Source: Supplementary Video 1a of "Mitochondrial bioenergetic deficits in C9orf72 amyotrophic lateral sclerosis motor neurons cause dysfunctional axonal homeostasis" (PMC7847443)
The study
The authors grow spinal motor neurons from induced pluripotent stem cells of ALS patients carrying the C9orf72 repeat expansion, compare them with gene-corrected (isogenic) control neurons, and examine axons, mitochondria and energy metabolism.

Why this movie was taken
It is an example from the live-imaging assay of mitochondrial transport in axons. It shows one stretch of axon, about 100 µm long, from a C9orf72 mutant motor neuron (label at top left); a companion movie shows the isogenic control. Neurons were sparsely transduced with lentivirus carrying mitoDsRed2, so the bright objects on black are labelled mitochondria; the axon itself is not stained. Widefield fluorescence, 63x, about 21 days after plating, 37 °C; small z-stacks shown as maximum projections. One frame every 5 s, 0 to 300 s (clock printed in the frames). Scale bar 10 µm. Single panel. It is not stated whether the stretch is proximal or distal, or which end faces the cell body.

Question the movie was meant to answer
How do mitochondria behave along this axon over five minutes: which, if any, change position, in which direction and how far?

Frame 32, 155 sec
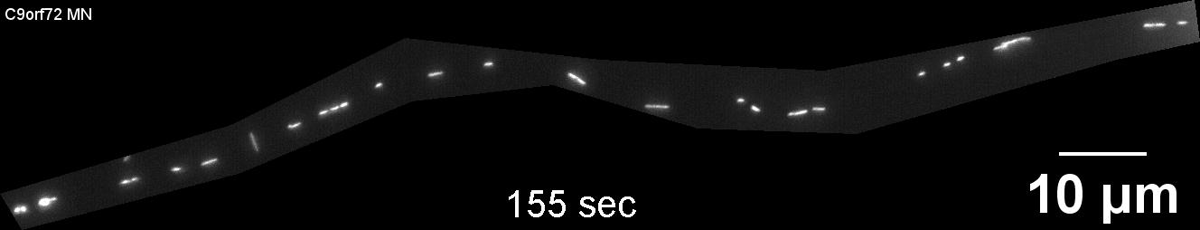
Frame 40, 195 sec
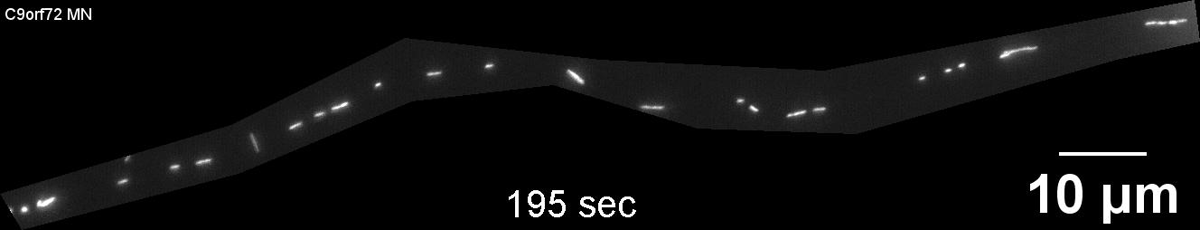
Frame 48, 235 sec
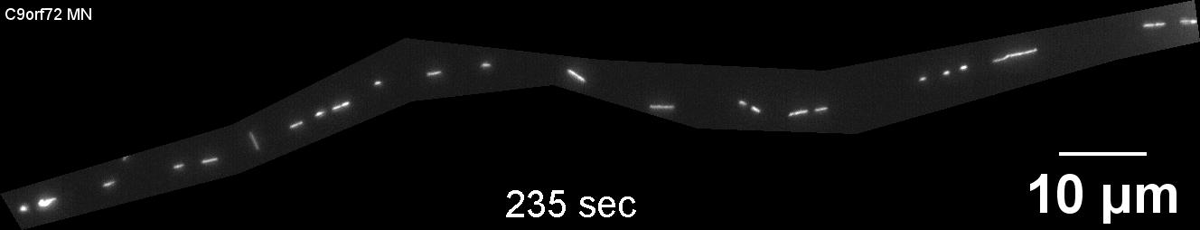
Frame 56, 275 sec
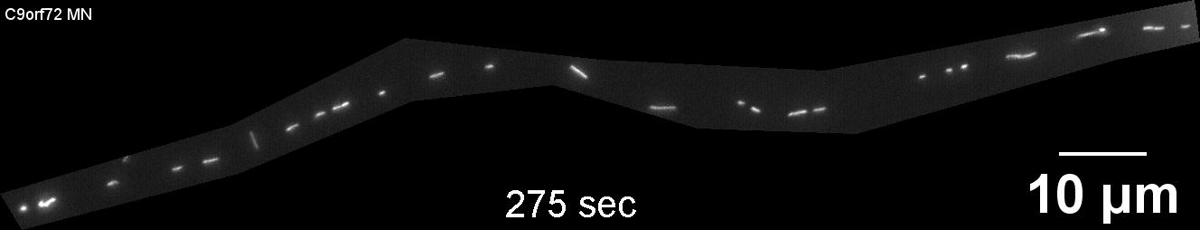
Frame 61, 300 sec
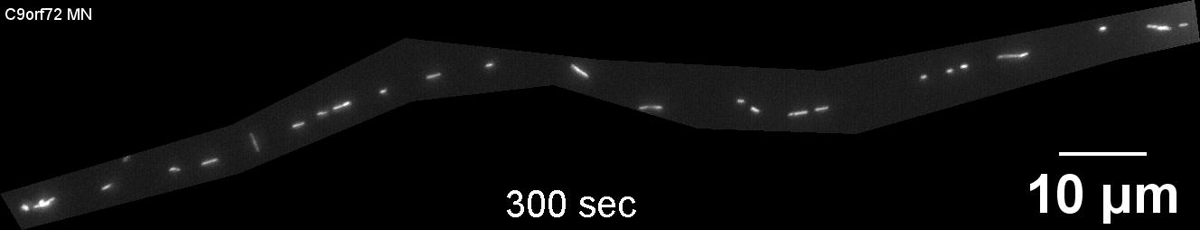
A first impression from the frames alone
A dot appears on empty track exactly where two opposing mitochondria probably met, and stays there. Frames: at 270 s the outer pair held three bodies and the empty stretch held none. At 275 s the outbound runner had a bright tip inside the gap and the pair was back to two. By 280 s the runner had moved on, leaving a compact dot at the tip's position that remained fixed to 300 s. Inference: either the incoming newcomer stopped at the encounter, or the runner shed its tip. The first would mean that meeting opposing cargo can arrest a mitochondrion on otherwise unoccupied track, by contact, tug or motor loss. The second would be fission in transit. Both would place a mitochondrion on new track without an obvious docking landmark. The meeting itself fell between frames.

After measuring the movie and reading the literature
Mitochondrion parks where an opposing one passes
Once in this film, one small mitochondrion probably leaves a parked group, stops on bare axon and stays for the last 25 seconds, while another runs past it the other way; in the companion film three opposing pairs pass without either stopping at the meeting point, so the meeting need not be the cause.

What cannot be tested comes first. Whether the meeting caused the stop needs many encounters, labelled organelles and faster frames; this film offers one candidate at one frame per 5 s. In the control, 0 of 3 scored opposing passes stopped at the meeting point, which counts against a causal reading.

The event itself is real. The stretch between a long rod and an outer parked pair is empty at 270 s. At 275 s a streak with a saturated spot at its front lies there; from 280 s to the end at 300 s a compact dot remains. Against parked neighbours, the spot and the later dot share one position to about 0.2 µm, apart from one small excursion. So the overlap was caught in a frame.

The reader left two choices: a newcomer stopped, or the runner shed its tip. Brightness favours the first. A body joined the outer pair at 245 s and raised its signal by about 6k; the pair dropped by about 6k at 275 s, as a dot worth 6.0k appeared; it rose by about 5k once the runner arrived. The rod lost 7.5k. Had the runner shed the dot, only about 1.5k would have reached the pair. An earlier run served as control: rod loss 19.1k, pair gain 19.2k, 1.5-fold over-read in transit, nothing left behind. Against this, the pair is noisy (sd 2.2k), its drop rests on one frame, and the runner's arrival is 2.5k short. I put a separate newcomer at about 80%.

In the control, one mitochondrion stops on bare axon at 45 s for about 35 s, with no opposing runner nearby, and moves off after one passes. Another stops at 230 s and stays to the end; it had passed an opposing runner about 10 µm and 20 s earlier. A third, ambiguous, pause of about 15 s follows another pass by 8-12 µm. Three passes leave nothing at the meeting point itself. A delayed effect is thus not excluded, but contact arrest is not shown. A faint blip at the dot's site at 60 s hints at a preferred place; it is one dim frame.

The source paper scores percent motile and number; Figs 1 and 5 and the supplement passages show no such event. Pausing near parked mitochondria and at shared sites is reported in zebrafish, crowding is reviewed and opposing collisions are modelled. A mitochondrion stopping on its track is ordinary stop-and-go transport; what is left is a single coincidence.

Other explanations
1. Runner shed its tip (fission in transit), about 15%. For: spot sits at the runner's leading tip at 275 s; the runner came off the rod; runner arrival at the pair is 2.5k short of rod loss. Against: rod loss 7.5k minus dot 6.0k leaves 1.5k, yet the pair gained about 5k and a visible tail (x 1124-1145) reached it at 280 s; the pair's 6.2k loss would need a separate exit.
2. Contact or tug arrested the newcomer, about 15% given that it is the newcomer. For: overlap at 275 s; in the control, pass B is followed within one frame by a body that pauses about 15 s near x 860, some 8-12 µm away, and pass C by a stop about 10 µm and 20 s further on, so a delayed effect is not excluded. Against: 0 of 3 control passes stop at the meeting point; newcomer may have stopped seconds earlier.
3. Pre-existing docking place. For: faint one-frame blip at 60 s at drift-corrected offset 156.6 px against 157.5 px. Against: one frame, 31 grey levels; runners crossed at 25-30 s and 130 s without stopping. Undecided.
4. Focus or debris artefact, under 3%: six frames at steady brightness, with linked changes in rod and pair.

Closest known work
Nearest: PMC6579510 (opened, passages): in zebrafish axons, mitochondria near a second, stationary mitochondrion pause more, and several pause at shared sites. Same: stops linked to another mitochondrion or to a site. Differs: there the obstacle is parked; here the other one is moving and the stop is on bare track. What is left as new is only one unproven coincidence of a stop with an oncoming runner.
PMC6823667 (opened, passages): review; stationary cargo and actin-rich places stall moving cargo. No head-on arrest in the passages read.
PMC13131845 (opened, passages): preprint model in which opposing mitochondria collide and jam, globular ones most. Same idea as collision arrest; simulation, density-dependent.
PMC4705540 (opened, passages): fusion and fission in fly axons, 35 events, 8 between moving mitochondria. Covers the shedding rival.
PMC3215736 (opened, passages): pausing regulated by GSK3b/tau; no encounters in the passages.

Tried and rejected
Tests the claim needs and their state. (a) Newcomer versus shed tip: intensity budget run, favours newcomer, not proof; photoconversion cannot be run. (b) Stops in excess at meetings: not answerable; 1 candidate in 1 scored pass here and 0 of 3 in the control, hand-scored, not exhaustive, at 5 s. (c) Order of stop and contact, and slowing at contact: cannot be resolved at 5 s.
First budget cropped the pair; redone. A check failed on an import. The 60 s blip is noted, not relied on. PGC1a kymographs unreadable. Literature searches cover open-access titles and abstracts only.

